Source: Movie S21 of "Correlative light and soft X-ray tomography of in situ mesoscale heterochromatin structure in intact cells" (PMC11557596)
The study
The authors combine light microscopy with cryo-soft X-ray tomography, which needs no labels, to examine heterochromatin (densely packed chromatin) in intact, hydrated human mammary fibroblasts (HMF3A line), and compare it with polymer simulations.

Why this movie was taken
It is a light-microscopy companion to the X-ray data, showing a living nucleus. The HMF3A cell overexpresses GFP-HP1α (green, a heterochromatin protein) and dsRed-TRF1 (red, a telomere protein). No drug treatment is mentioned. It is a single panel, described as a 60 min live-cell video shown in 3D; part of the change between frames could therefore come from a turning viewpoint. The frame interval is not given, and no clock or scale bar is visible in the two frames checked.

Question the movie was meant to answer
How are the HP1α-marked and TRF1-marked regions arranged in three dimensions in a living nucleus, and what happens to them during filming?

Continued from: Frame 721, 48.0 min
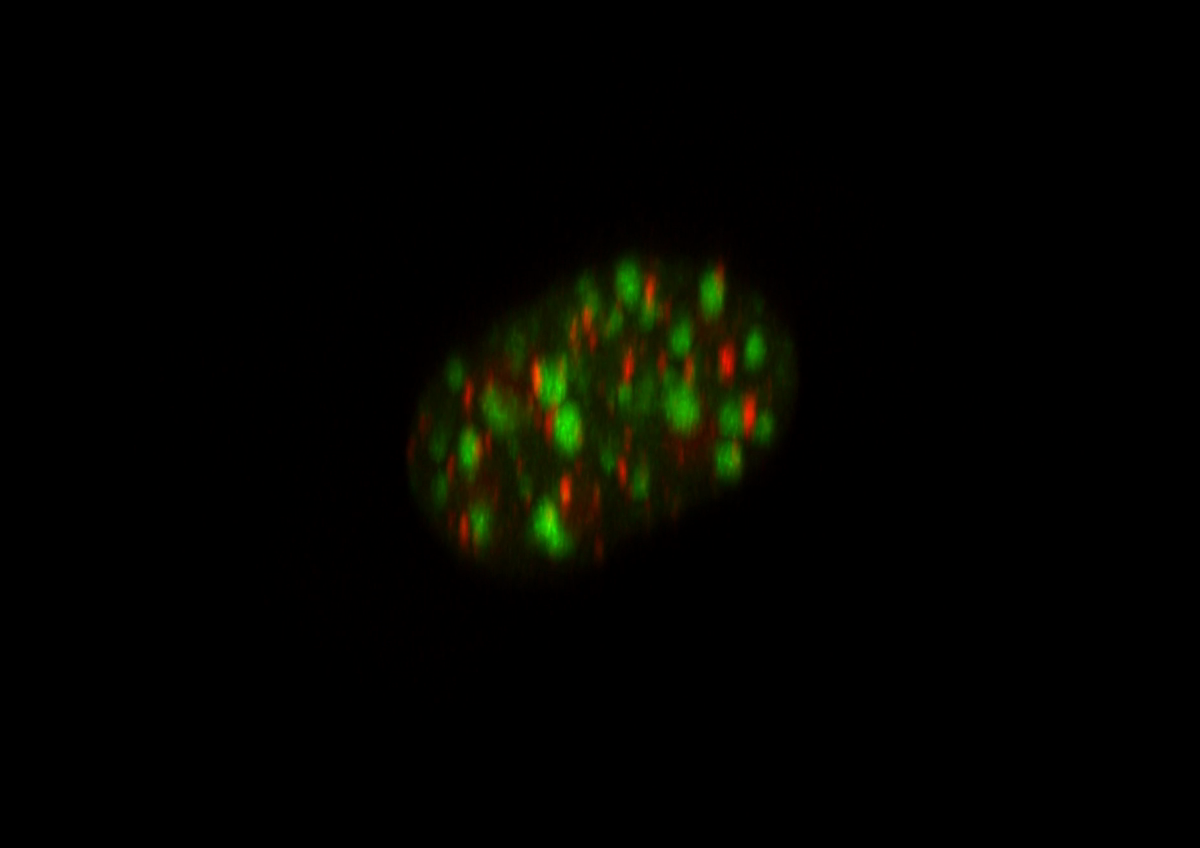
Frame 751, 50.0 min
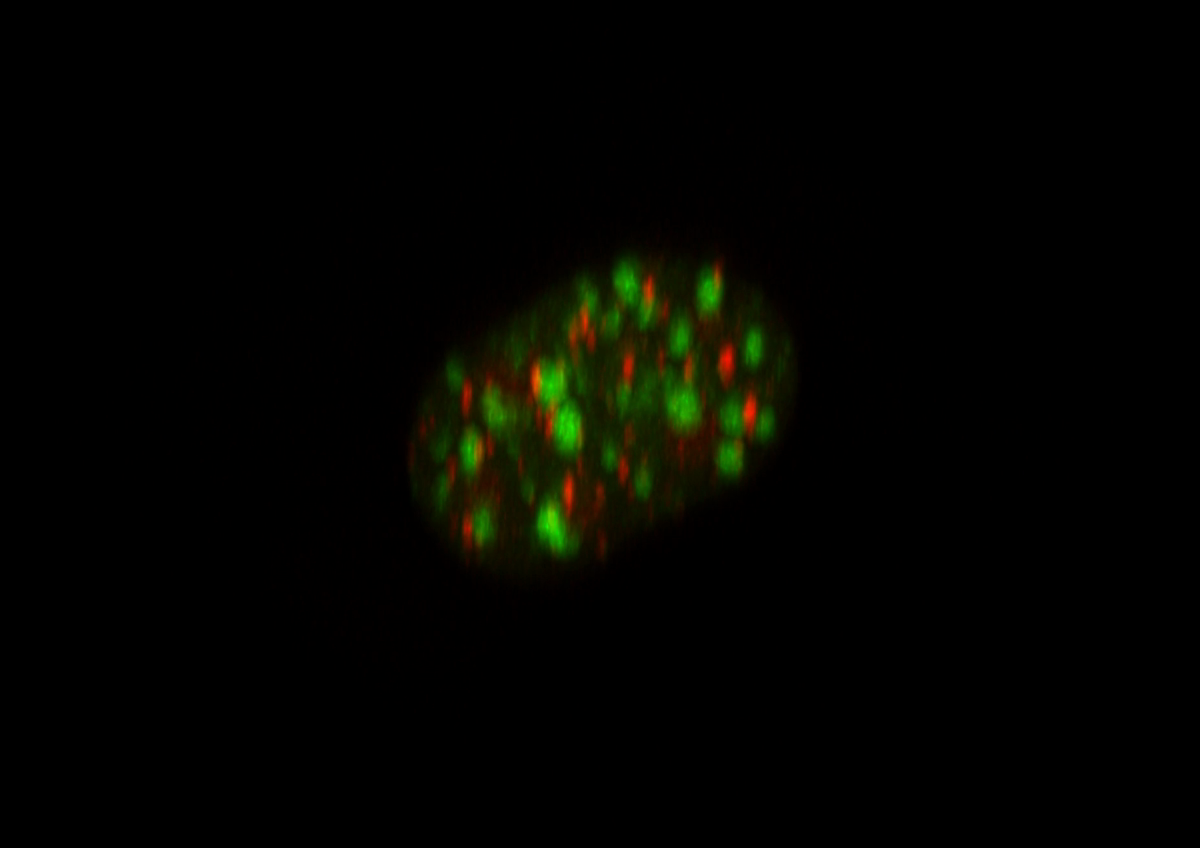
Two telomeres near the upper edge approach further while the nucleus turns by nearly a degree. Face-on, the spacing of these TRF1 foci falls by about a fifth to little more than one focus width, after nuclear motion is discounted, so this telomere is changing neighbours rather than being carried. The fork-like TRF1 signal in this view tightens accordingly, with the lower focus of the earlier streak still separate.

HP1α domains and TRF1 foci along the upper edge shift one way while those low in the nucleus shift the opposite way, and domains at the far upper end rise slightly. The face-on view gives the same angle, so this is real rotation, again in the backward sense of 36–41 min. The cytoskeleton probably drives it.

The perinucleolar HP1α crescent is a compact body with a dim extension at 50.0 min. The TRF1 focus above the large low domain lengthens and settles back toward its flank, so its earlier upward shift was transient. The overlapping pair stays distinct.

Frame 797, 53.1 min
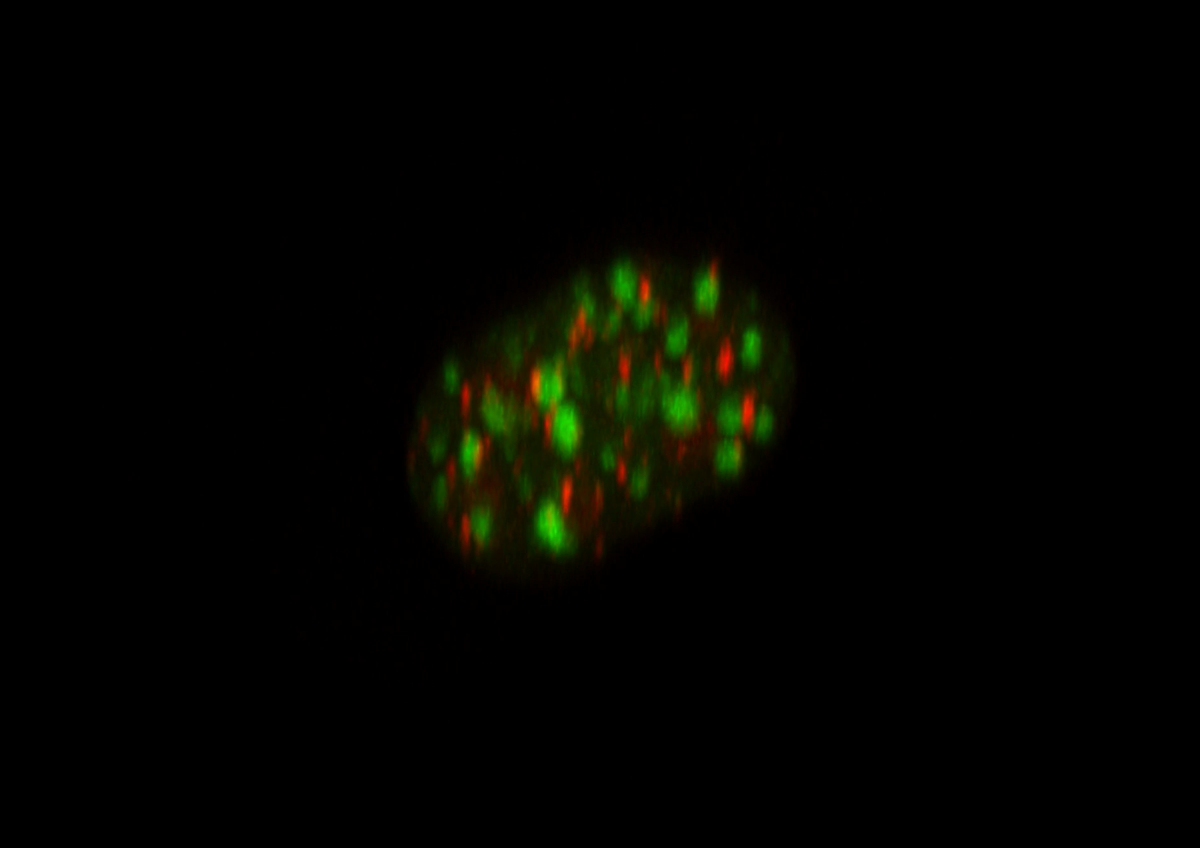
Two telomeres near the upper edge come together. Face-on, their TRF1 foci close to about one focus width by 51–53 min and appear as a single elongated spot, so the blending here is not merely foci crossing along the blurred axis of this view. Either chromosome ends are associating or the chromatin that carries them has brought them side by side. In human fibroblasts telomeres are often clustered (PMC6893014), but a remaining offset in depth could still hide a gap, so contact is not established.

The nucleus otherwise keeps its arrangement. Nearly all HP1α domains and TRF1 foci shift sideways in the same direction, with a slight further back-turn of about a quarter of a degree, so translation dominates.

The large central HP1α domain keeps its dim shoulder without HP1α spreading, and the perinucleolar crescent keeps its uneven form. The overlapping pair stays distinct, as its separation face-on predicts.

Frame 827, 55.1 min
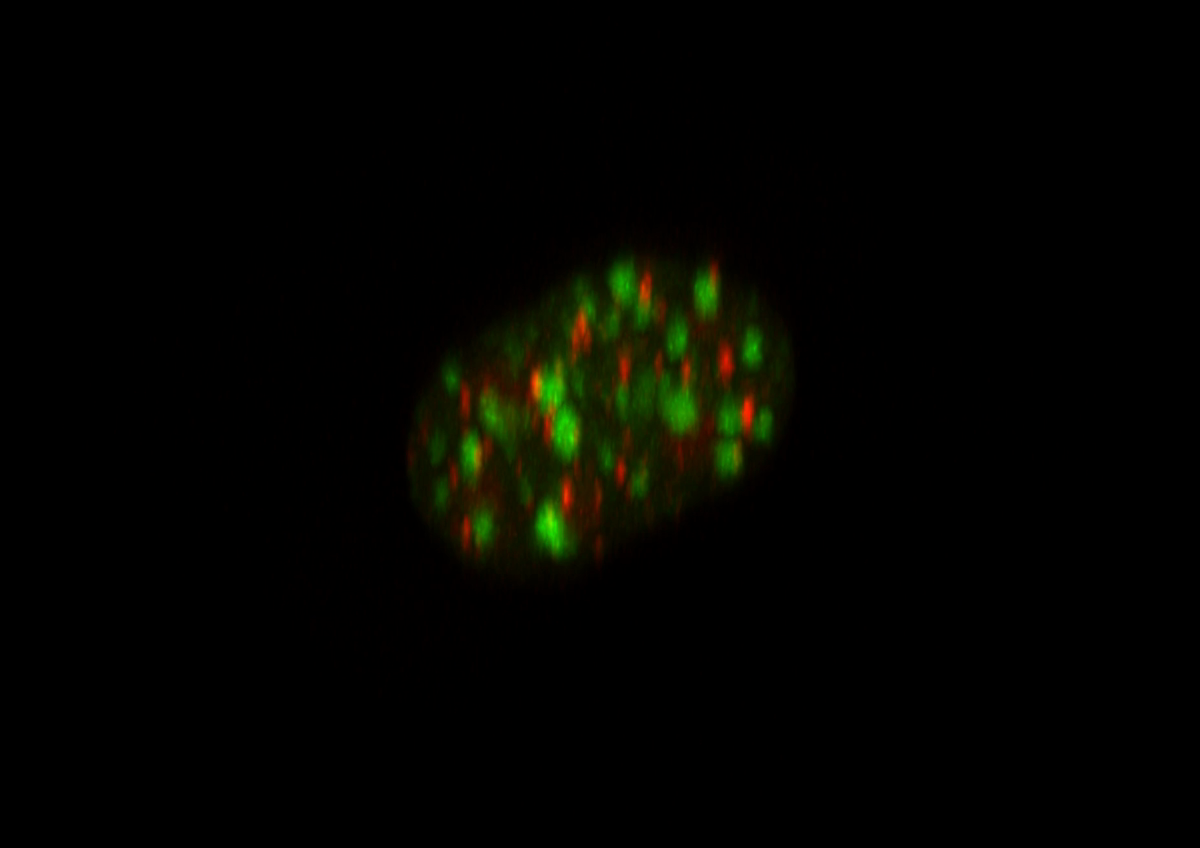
The two telomeres that came together near the upper edge stay together. Face-on they remain one elongated TRF1 spot, about a focus width between centres, with no sign of separating. In this oblique view they form part of a fork, whose second lower prong is the other TRF1 focus that separated from the streak by 48 min. The association has therefore outlasted the minute-to-minute jiggling of other telomeres.

The nucleus keeps its layout with small, uneven shifts and almost no turning. The overlapping HP1α pair and several other domains settle slightly downward while the uppermost large domain rises a little. Slight tilt or gentle flexing of the chromatin network could do this, although axial blur makes such small displacements uncertain.

The perinucleolar HP1α crescent is broader at 54 min, then by 55.1 min has a narrow main body with a dim extension, another brief fluctuation. The overlapping pair stays distinct. The TRF1 focus above the large low domain keeps its place at the nucleolar edge; TRF1 release cannot be inferred.

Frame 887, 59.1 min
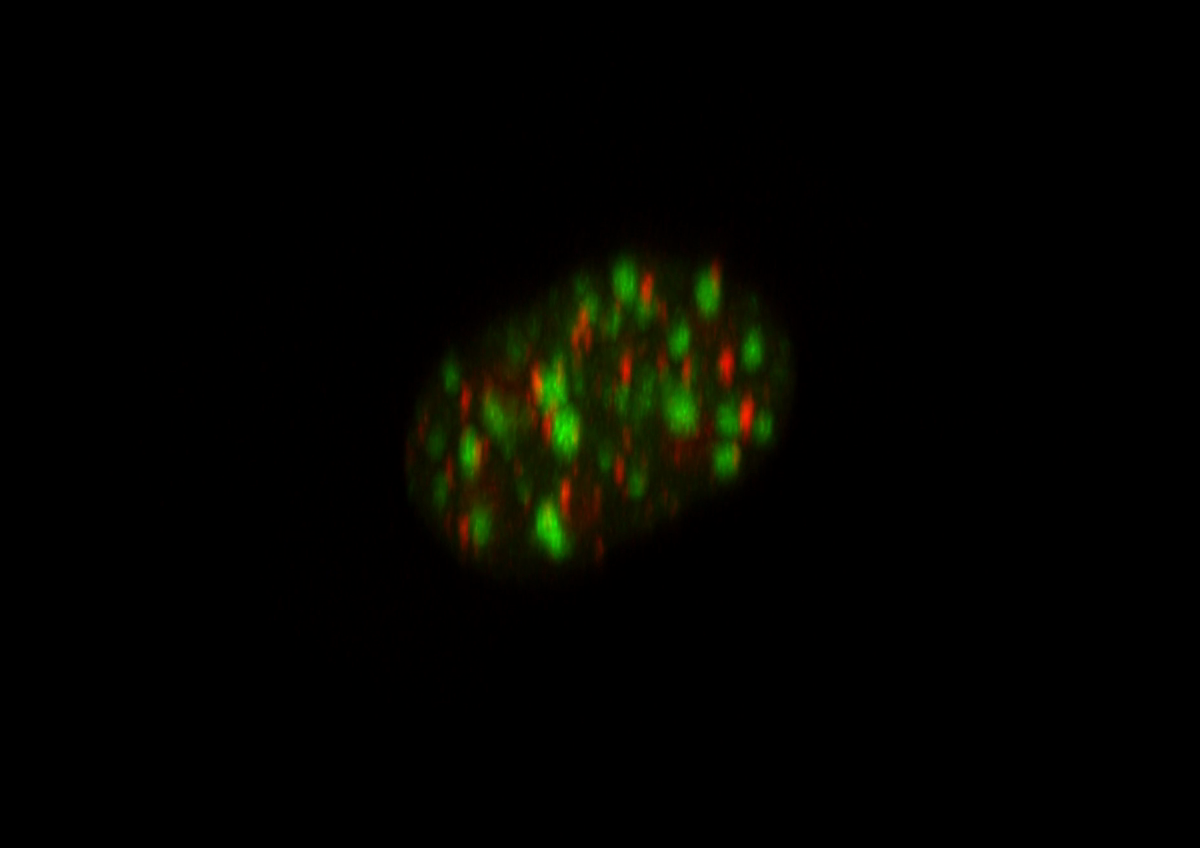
The two upper telomeres are still together after another four minutes, while the nucleus turns by about 0.7 degree. Face-on, their TRF1 foci stay within one focus width and move as a unit, so they have now kept company for some eight minutes, long enough to suggest association or a shared chromatin neighbourhood. In this view the fork blurs around 57 min and shows clearer prongs by 59.1 min; the prongs separate foci at different depths and do not show the pair parting.

HP1α domains and TRF1 foci along the upper edge shift one way and most low ones shift back, while one end rises and the other sinks. The face-on view gives a similar angle, so the nucleus itself turns, again forward after the backward turns of 48–53 min. Cytoskeletal forces probably drive this rocking.

The perinucleolar HP1α crescent is a slanted body with a faint extension. The overlapping pair stays distinct, and the central telomere keeps its HP1α partner. Nucleoli keep their TRF1 haze and HP1α borders, so the main compartments stay in place while HP1α exchange, known from other work, goes unseen.

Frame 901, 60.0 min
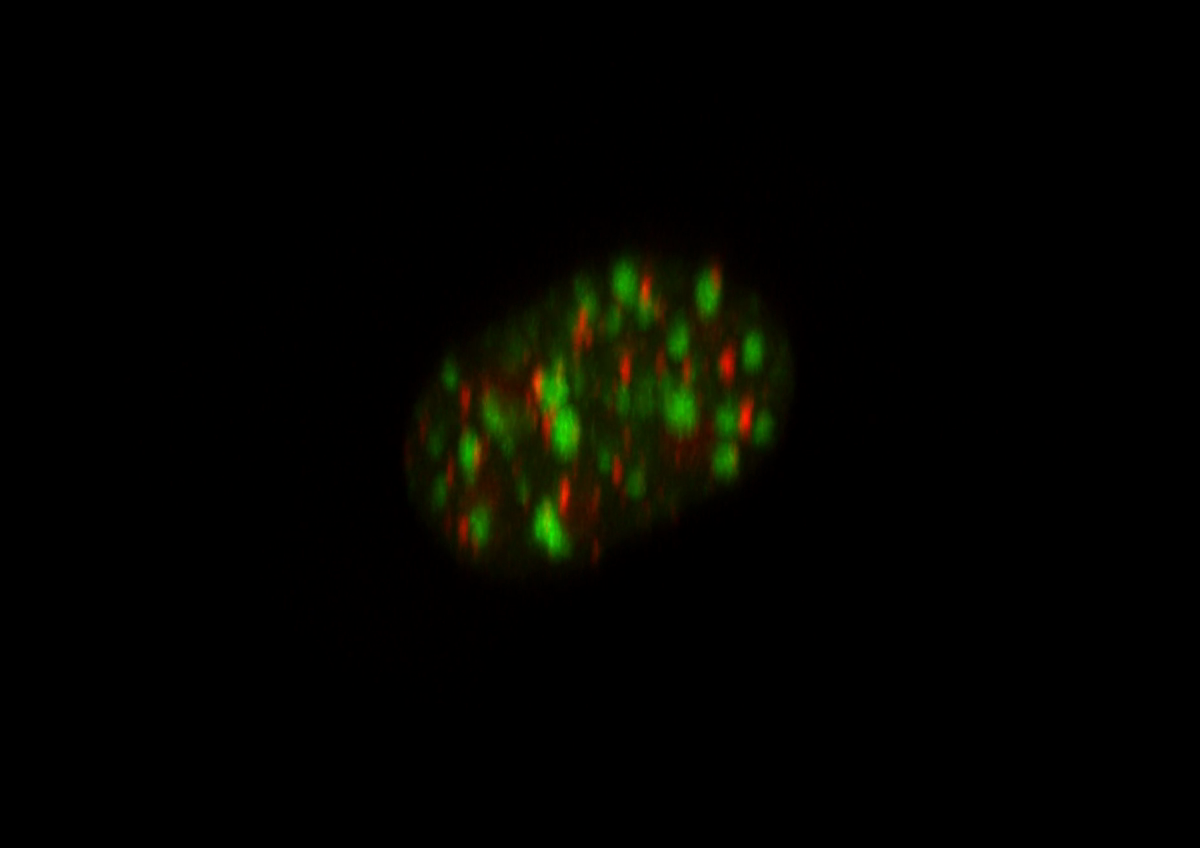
The nucleus reaches the end of the hour with its heterochromatin layout unchanged and one telomere in a new neighbourhood. Its only movement is one small step. Several low HP1α domains and TRF1 foci shift slightly one way while much of the upper edge barely moves, and any turn is about a fifth of a degree.

Near the upper edge, the TRF1 fork is tighter, with two of its foci the telomeres that stood about three focus widths apart at the start. They remain together at the end.

The perinucleolar HP1α crescent shows a narrow body and a faint extension, within its recent range. The overlapping pair stays distinct. Total HP1α signal is now about 14% below its starting value and TRF1 about 5%, with HP1α domains and nucleoplasm fading alike, so bleaching is likelier than heterochromatin dissolving.

Over the hour, telomeres remain mostly beside heterochromatin or apart from it, and much of the heterochromatin stays at nucleolar edges, as expected of tethered chromatin. The movie cannot show the attachments themselves or HP1α exchange.

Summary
This interphase fibroblast nucleus keeps its heterochromatin in place for an hour, much of it at nucleolar edges, while one telomere moves to join another. In other work, HP1α dimers bridge H3K9-methylated nucleosomes (PMC11930357) and exchange quickly, while TRF1 binds telomeric repeats. At 0.0 min, about three dozen HP1α domains lie among smaller TRF1 foci. The rounded patches of TRF1 haze are nucleoli: the companion movie shows the same nucleus face-on, and bright field reveals them there. All large HP1α domains can still be matched at 60.0 min.

The nucleus rocks as one body, turning forward by between two and three degrees from 16 to 36 min, back by about two by 54 min, then slightly forward. Both views record the same angles, so the nucleus turned and the viewpoint did not; the cytoskeleton probably drives this. HP1α signal fades by about 14% in domains and nucleoplasm alike, as bleaching would do.

Two large HP1α domains that seem to touch are a domain width apart face-on, so their staying distinct says nothing about coalescence. The HP1α region that seems to broaden and narrow is a crescent along a nucleolus whose face-on shape is steady.

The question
The movie, read with its companion, answers this largely. HP1α domains and TRF1 foci form distinct compartments. Face-on, HP1α-dense chromatin is two to three times more frequent at nucleolar edges than far from nucleoli, in line with the heterochromatin that surrounds nucleoli in other systems (PMC12717012). Several telomeres lie beside domains or nucleoli. During filming the layout is stable: no domain clearly fuses, divides or disappears, and most telomeres only jiggle and ride with the nucleus.

The exception is near the upper edge. Two TRF1 foci about three focus widths apart until roughly 27 min close in steps to one focus width by 51–53 min and stay together to the end.

Depth remains uncertain. Axial blur cannot show whether those telomeres touch or whether a telomere lies inside a domain. The movie also does not show attachments, HP1α exchange or the cause of movement, and it follows one nucleus overexpressing both proteins.

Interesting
1. One upper telomere travels to its neighbour (27–53 min) and stays. After nuclear motion is removed, its displacement is more than twice that of any of ten other telomeres followed. I am confident of the approach, which two views show, but not of contact. It could be telomere clustering, as described in human fibroblasts (PMC6893014), or slow movement of the surrounding chromatin. Higher axial resolution, with the subtelomeres labelled, would separate these.

2. Heterochromatin borders the nucleoli, including a crescent wrapped along one of them (0.0–60.0 min). I am confident of the arrangement, but not that nucleoli hold these domains in place. Disrupting nucleoli by inhibiting RNA polymerase I while tracking HP1α would test this.

3. TRF1 haze persists in nucleoli (0.0–60.0 min). The related TRF2 is known there (PMC5582526), but overexpression could also cause it. TRF1 tagged at its endogenous gene would test this, and FRAP would show whether the protein is held or exchanging.

